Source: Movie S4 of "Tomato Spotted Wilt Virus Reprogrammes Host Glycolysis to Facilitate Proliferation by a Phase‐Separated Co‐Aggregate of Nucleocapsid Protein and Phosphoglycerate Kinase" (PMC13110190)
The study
The authors examine how the TSWV nucleocapsid protein (N) behaves together with phosphoglycerate kinase (NbPGK), a glycolytic enzyme of the host plant Nicotiana benthamiana, in leaf cells and with purified proteins.

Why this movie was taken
It is the test-tube FRAP (fluorescence recovery after photobleaching) experiment; there are no cells. Wild-type N and NbPGK, both tagged with sfGFP and purified from E. coli, were mixed (10 µM stocks, equal volumes) in buffer (150 mM NaCl, 20 mM Tris-HCl, pH 7.5). The mixing assays used 0 to 8% PEG8000; the amount in this movie is not stated. Green is sfGFP, so it cannot tell the two proteins apart. In FRAP a laser bleaches a chosen area; which droplet was bleached, and in which frame, is not stated. Single confocal panel, 63 frames, about 2.7 s apart on average; the printed clock (apparently h:min:s) runs from 0 to 2 min 45 s. Scale bar 10 µm.

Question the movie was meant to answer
How does fluorescence in a bleached droplet behave over time after bleaching?

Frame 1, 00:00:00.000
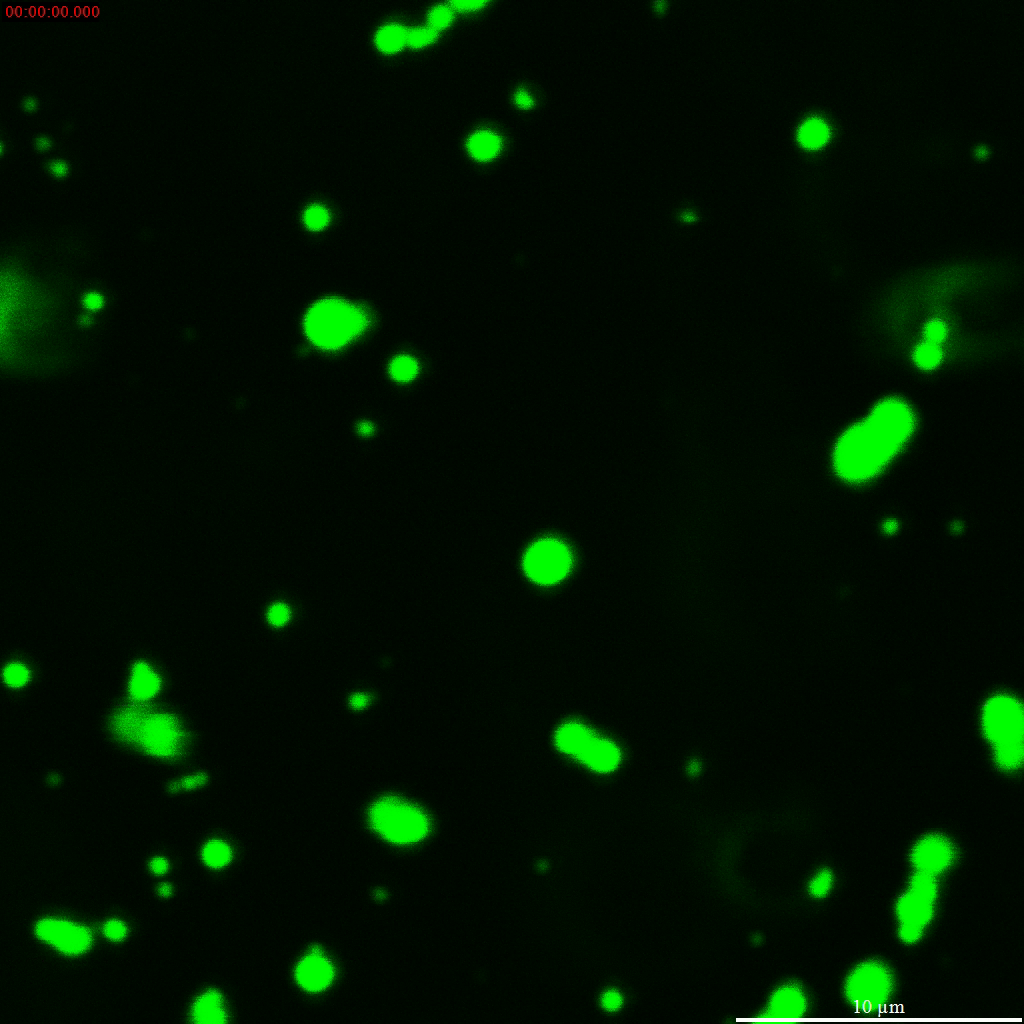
Purified TSWV N, the protein that coats the viral RNA genome, and NbPGK, a host glycolytic enzyme that makes ATP from 1,3-bisphosphoglycerate, have separated from the buffer into protein-rich condensates. With no cells present, only the proteins and buffer, plus any PEG crowding, can drive this. Such condensates usually form when many weak contacts between proteins outcompete their contacts with water, while molecules still exchange with a dilute phase. Both proteins carry sfGFP, so the signal shows where tagged protein is, not whether N and NbPGK share each droplet.

The mixture is already well demixed: bright bodies, from submicron specks to a few micrometres long, sit in a nearly dark dilute phase. Round droplets, such as the one about 1.7 µm across near the centre, suggest surface tension and thus a liquid state at least when they formed. Peanut-shaped pairs and short chains are touching or partly fused; they may be caught mid-fusion or be too viscous to round up, which one frame cannot decide. The faint hazy patches are probably out-of-focus material.

No droplet is obviously bleached yet. Bleaching will test whether tagged molecules move within a droplet or enter from outside. The brightest droplets look saturated, which could mask small intensity changes.

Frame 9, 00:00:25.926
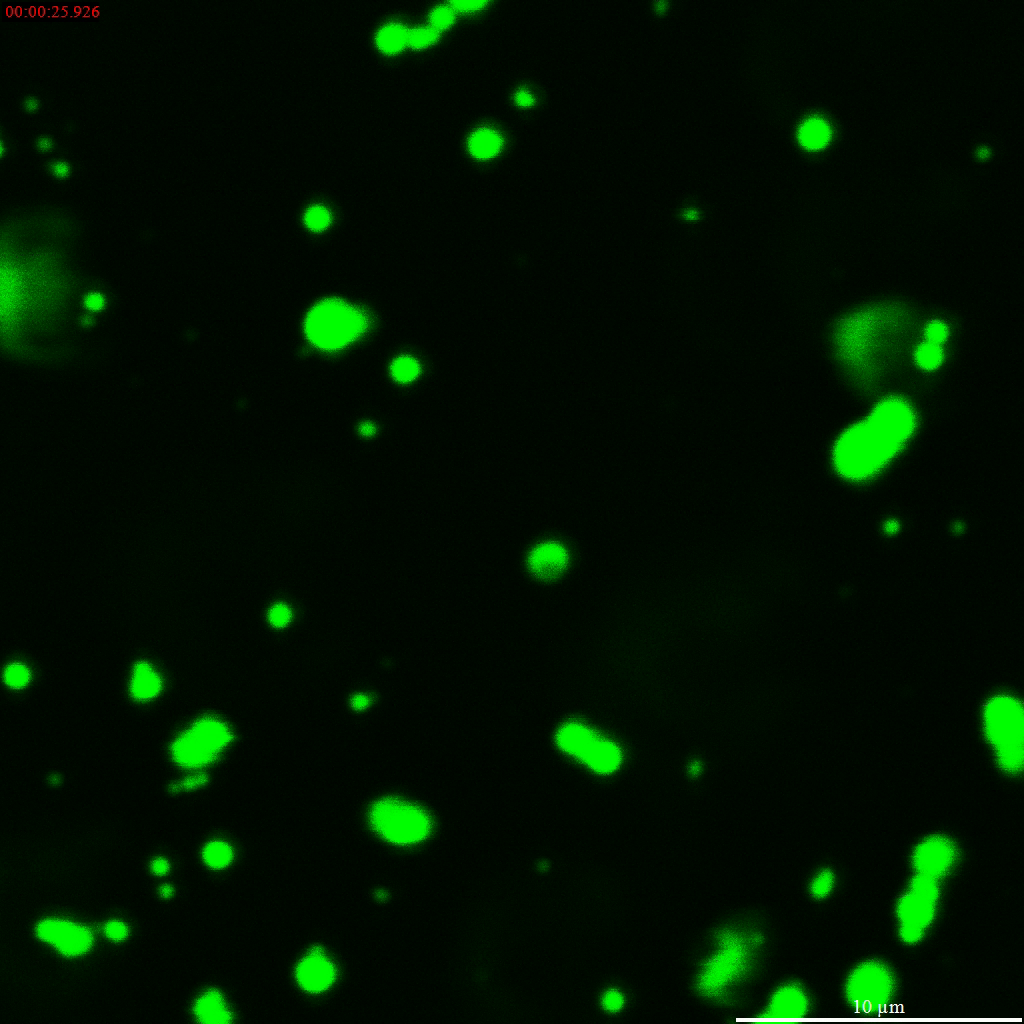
The tagged protein is moving inside the central droplet, which was bleached between about 5 and 13 s. The bleach removed most of the droplet's signal, the cap included: at 13 s only a crescent on its upper side still fluoresced strongly. By 26 s signal has spread downward into the dark part, leaving a top-to-bottom gradient. Refilling from the unbleached side points to diffusion within the droplet; entry from the dilute phase alone should refill the rim more evenly. But the droplet as a whole also gained about a third in signal while its cap's outer edge did not dim, so sharing within this plane is not the only source. Molecules entering from above or below the focal plane or from outside, or sfGFP waking from a reversible dark state, could add to it. Mixing about a micrometre remains incomplete after more than 10 s, so the interior is probably viscous. Neighbouring droplets kept their brightness, so the loss was targeted bleaching.

The peanut-shaped pairs have not rounded up, which argues against rapid fusion. They may be viscous, partly gelled or held by the surface. At lower left, a loose condensate drifts in and out of focus, overlaps a small droplet and separates again, so they did not fuse.

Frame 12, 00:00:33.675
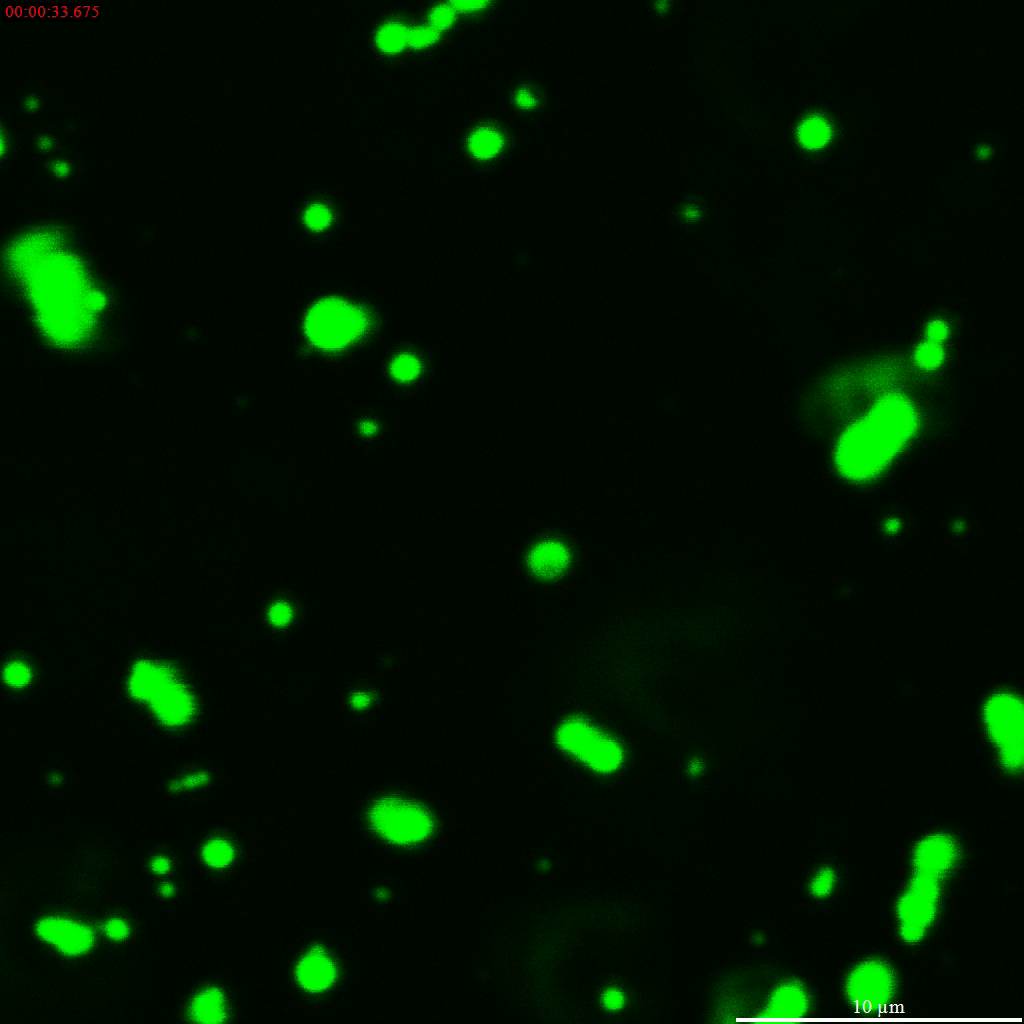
Tagged protein keeps spreading through the bleached droplet: the lower side has brightened further since 26 s, leaving only a shallow top-to-bottom gradient with its dimmest part still at the bottom edge. The persistent direction continues to favour internal diffusion from the brighter cap. If that cap were the only source it should dim as the rest fills; instead its unsaturated outer edge holds steady and the whole droplet is about half again as bright as at 13 s. Some signal therefore arrives from elsewhere, perhaps less-bleached protein above or below the focal plane, the dilute phase, or recovery of sfGFP itself. Covering roughly 0.7 µm in about 20 s suggests a diffusion coefficient near 0.01 µm²/s, probably thousands of times below that of free protein in buffer, consistent with molecules repeatedly binding and releasing their neighbours.

Larger condensates are still suspended and jostled by Brownian motion or flow, while most small droplets stay put, probably settled on the glass. The loose lower-left condensate tumbles, approaches a small droplet and overlaps it by 34 s; another overlaps a small droplet at upper left. Neither pair has rounded into one body, so contact, stacking and early fusion all remain possible.

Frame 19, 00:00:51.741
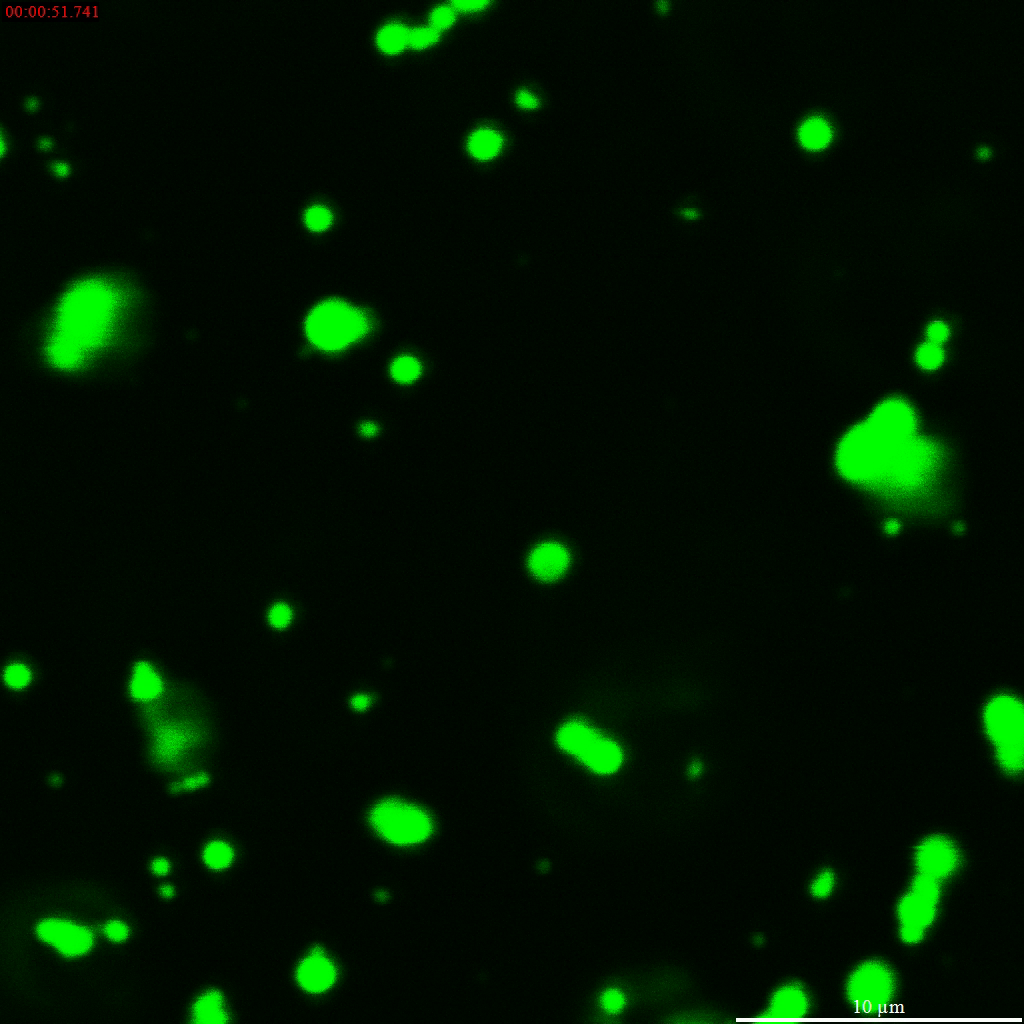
Tagged protein has now almost evened out across the bleached central droplet: the gradient left at 34 s has nearly gone, with only a slightly dimmer lower side. Most of the visible molecules must therefore be mobile on a scale of tens of seconds, as expected of a viscous liquid rather than a solid aggregate. Internal mixing within the imaged slice only shares out the surviving fluorescence, yet the droplet's signal has grown by about 60% since 13 s, far more than its neighbours' few per cent. The extra must come from less-bleached protein above or below the focal plane, from the dilute phase, or from reversible darkening of the tag, which is known to distort GFP recovery (PMC4169462). The movie cannot separate these. In other half-bleached coacervates, a deep dip in the unbleached half marked internal mixing with little outside exchange (PMC9758202); no such dip is seen here.

Whole condensates behave differently. The loose lower-left condensate separated from its small droplet, overlapped it again, then drifted out of focus, leaving that droplet intact, so the 34 s overlap was not fusion. At right, a suspended condensate moved behind or onto a peanut-shaped pair, which kept its outline. Molecules thus mix while joined shapes persist, perhaps because surface tension is low or glass pins them.

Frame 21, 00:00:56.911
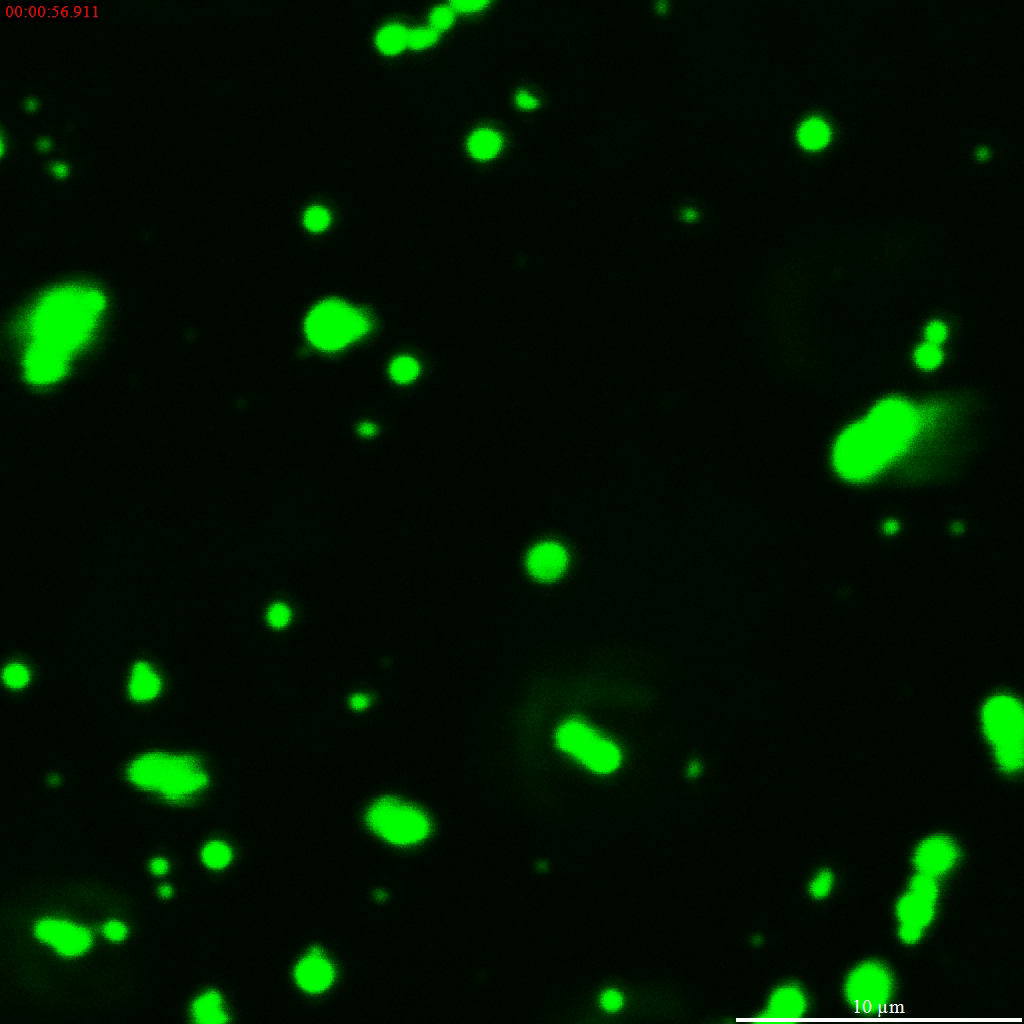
The bleached central droplet has nearly finished redistributing its tagged protein: it looks almost uniform, with only a faint dimness low down, and its signal has risen only a few per cent since 52 s. The fast part of recovery is therefore over. The droplet was too bright to measure before bleaching, so the return, at most about 63% of its starting signal, is an upper limit and not a mobile fraction.

At right, the suspended condensate came into view beside the peanut-shaped pair at 54 s and has now blurred out of focus still next to it, while the pair keeps its outline. Their overlap was therefore stacking or brief contact rather than fusion. The loose lower-left condensate has returned to focus and now covers a short rod-like body, again without evidence of merging.

The upper-left condensate shifted about 1 µm and changed its projected outline, probably by tumbling, yet stayed lobed. The bump at its upper end coincides with the small stationary droplet it overlapped earlier, but the narrower lower lobe is its own. Because it moves freely, pinning to glass is an unlikely explanation for its unrounded shape. Slow shape relaxation, from low surface tension or partial gelation, fits better: proteins can exchange neighbours locally while a longer-lived network of contacts resists flow of the whole body.

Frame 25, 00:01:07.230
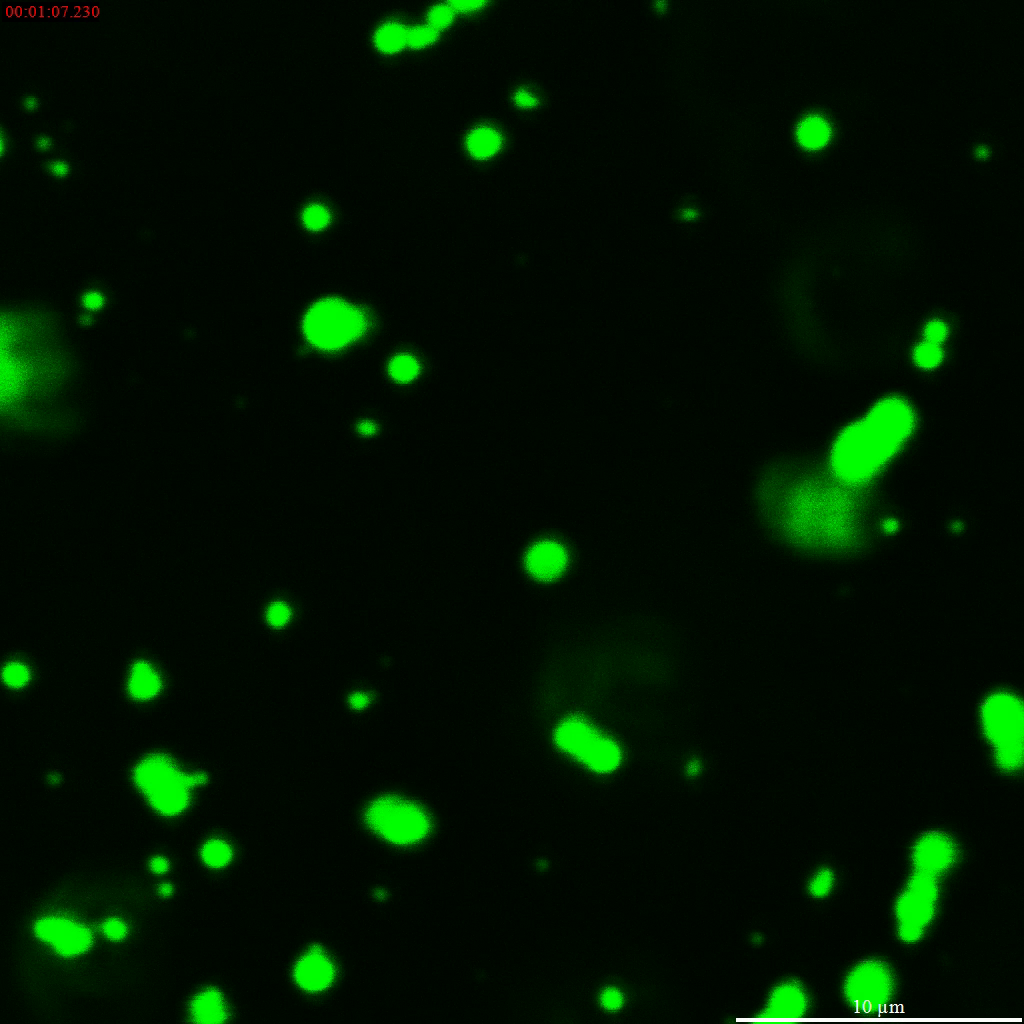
The tagged protein in the bleached central droplet now looks evenly mixed: the faint dimness low down seen at 57 s has gone, and no new gradient has formed. Internal redistribution is essentially finished, about a minute after bleaching. Relative to its neighbours the droplet gained almost nothing over these 10 s, so supply from elsewhere has also slowed sharply.

The loose lower-left condensate stops wandering. It reorients between 57 and 62 s, exposing the rod-like body at its edge, and then holds the same place and irregular outline. It has probably settled on the glass, perhaps sticking to the rod, and shows no sign of rounding up with it.

Other condensates keep drifting past one another without merging. The upper-left condensate slides away and out of focus, uncovering the small droplet and a fainter speck that stayed put, so their overlap was stacking or brief contact. At right, the blurred condensate crosses about 4–5 µm past the peanut-shaped pair, from one flank to its lower end, showing on both sides of it on the way, so it probably passes at another depth; the pair keeps its outline. These bodies drift differently, so Brownian motion, perhaps with local flow, is likely.

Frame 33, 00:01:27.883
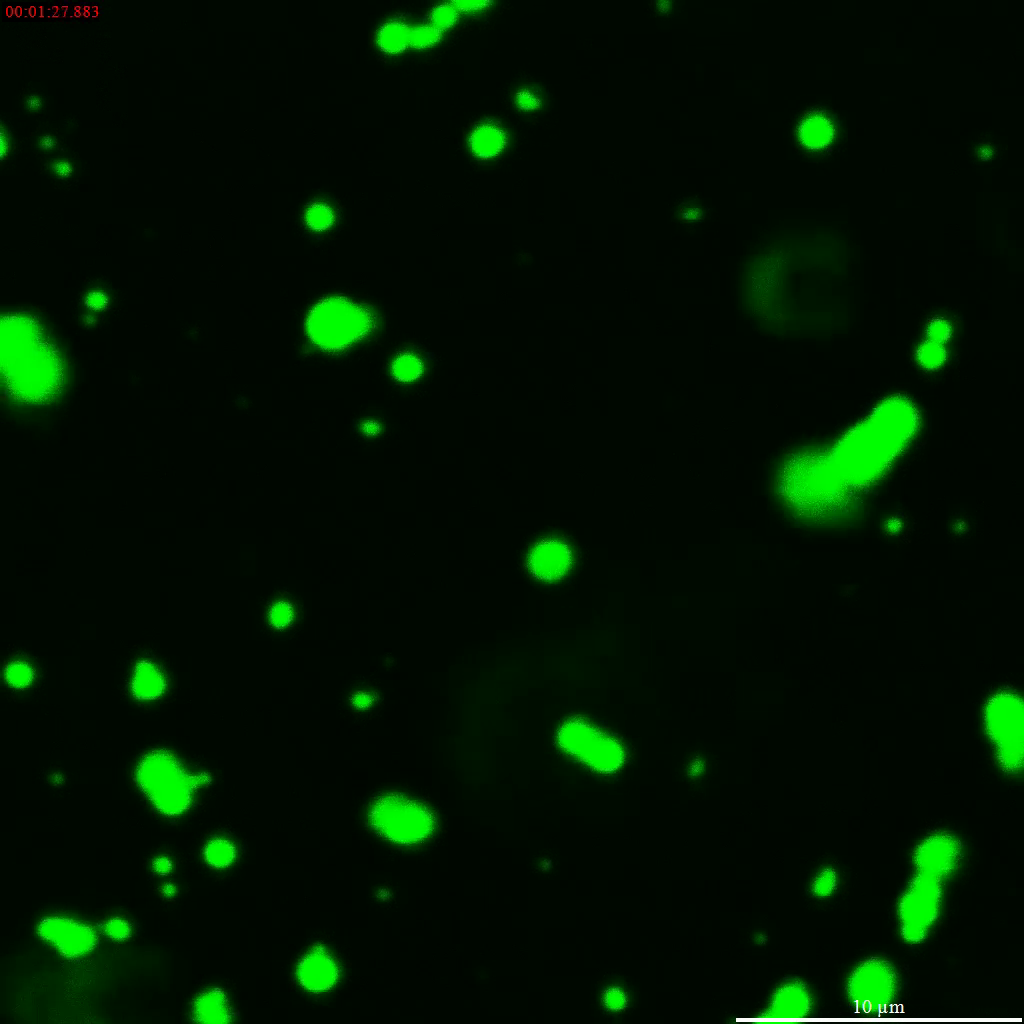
The bleached central droplet stays evenly bright from 67 to 88 s, so tagged protein inside it is still well mixed and no new gradient has appeared. It brightens slightly, about 5% more than its neighbours, which also brighten as focus shifts. Any remaining supply from outside the imaged slice is therefore slow.

At right, the suspended condensate stays beside the lower end of the peanut-shaped pair, reorienting and fading, then brightens and sharpens by 88 s as it comes closer to focus. Lingering there for 20 s weakens my view that it was just passing, and suggests it may be loosely attached or confined nearby. The pair has not rounded, and the neighbour's remaining blur implies a different depth, so fusion is not shown.

The upper-left condensate returns to focus by 72 s, now clear of the stationary droplet, and then only wobbles by a fraction of a micrometre. It has probably reached the surface, as the lower-left condensate did earlier. Its visible part remains two-lobed for the next 15 s, so it arrived as a joined body and did not round up, again fitting slow shape relaxation from high viscosity, low surface tension or partial gelation.

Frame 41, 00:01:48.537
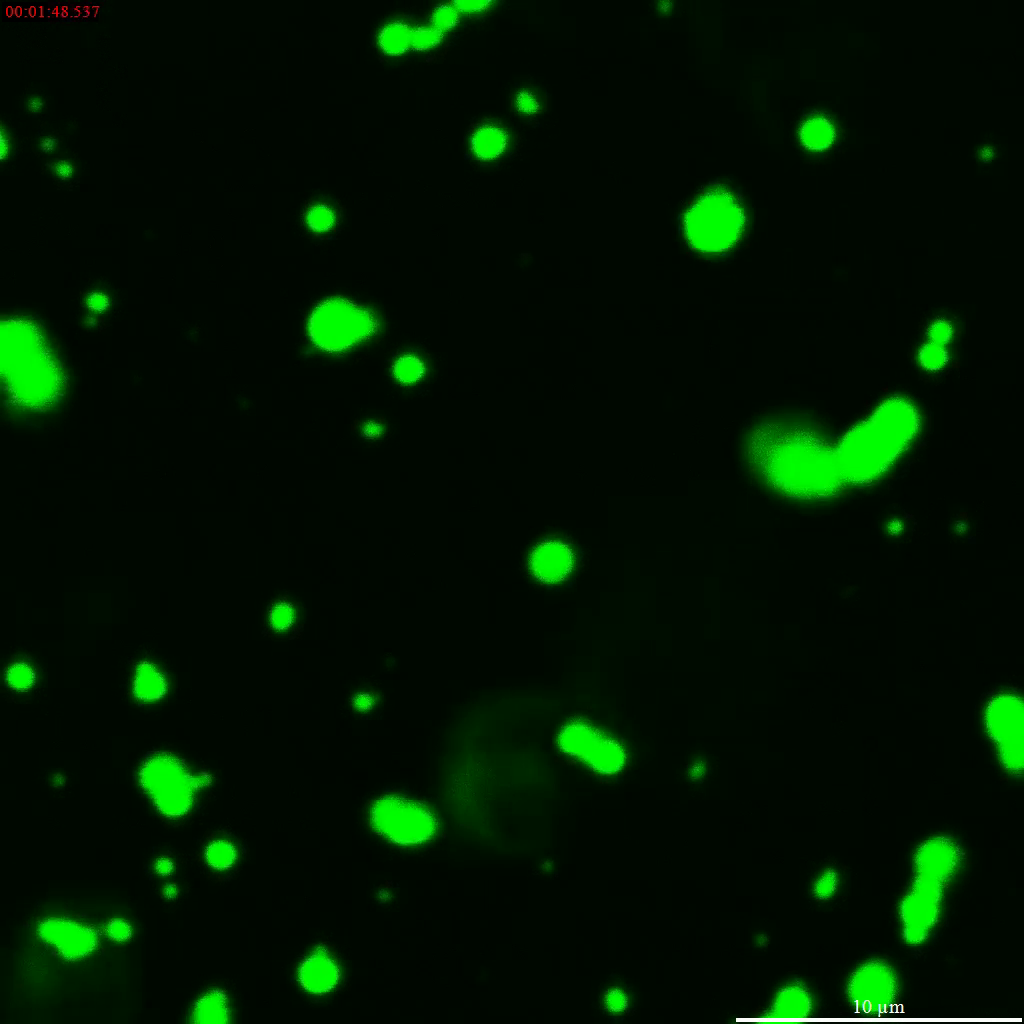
A new tagged condensate settles, or diffuses, into the focal plane from the suspension above the peanut-shaped pair. Its wide, dim halo at 88 s tightens and brightens, and between 98 and 101 s it becomes a sharp body about 2.0 by 2.5 µm. The brightening is refocusing, not recovery. It travels 3–4 µm sideways in 20 s, roughly what Brownian motion predicts for its size in a water-like medium, then shifts only about 0.3 µm in the last 3 s, so it may be reaching the surface. It now overlaps a small stationary speck, which does not show fusion. As it turns, a small lobe appears on its upper edge from 106 s. The main body's roundness fits surface tension shaping a liquid, but the unabsorbed lobe fits slow coalescence.

The neighbour of the peanut-shaped pair pivots to the pair's side, sharpens by about 98 s and then holds still. Loose attachment is now likelier than passing, but a notch remains and neither body rounds up: probably adhesion without rapid coalescence.

The bleached central droplet stays uniform. Compared with its neighbours it has stopped gaining signal since about 98 s, at no more than two thirds of its starting level, so both mixing and resupply have levelled off.

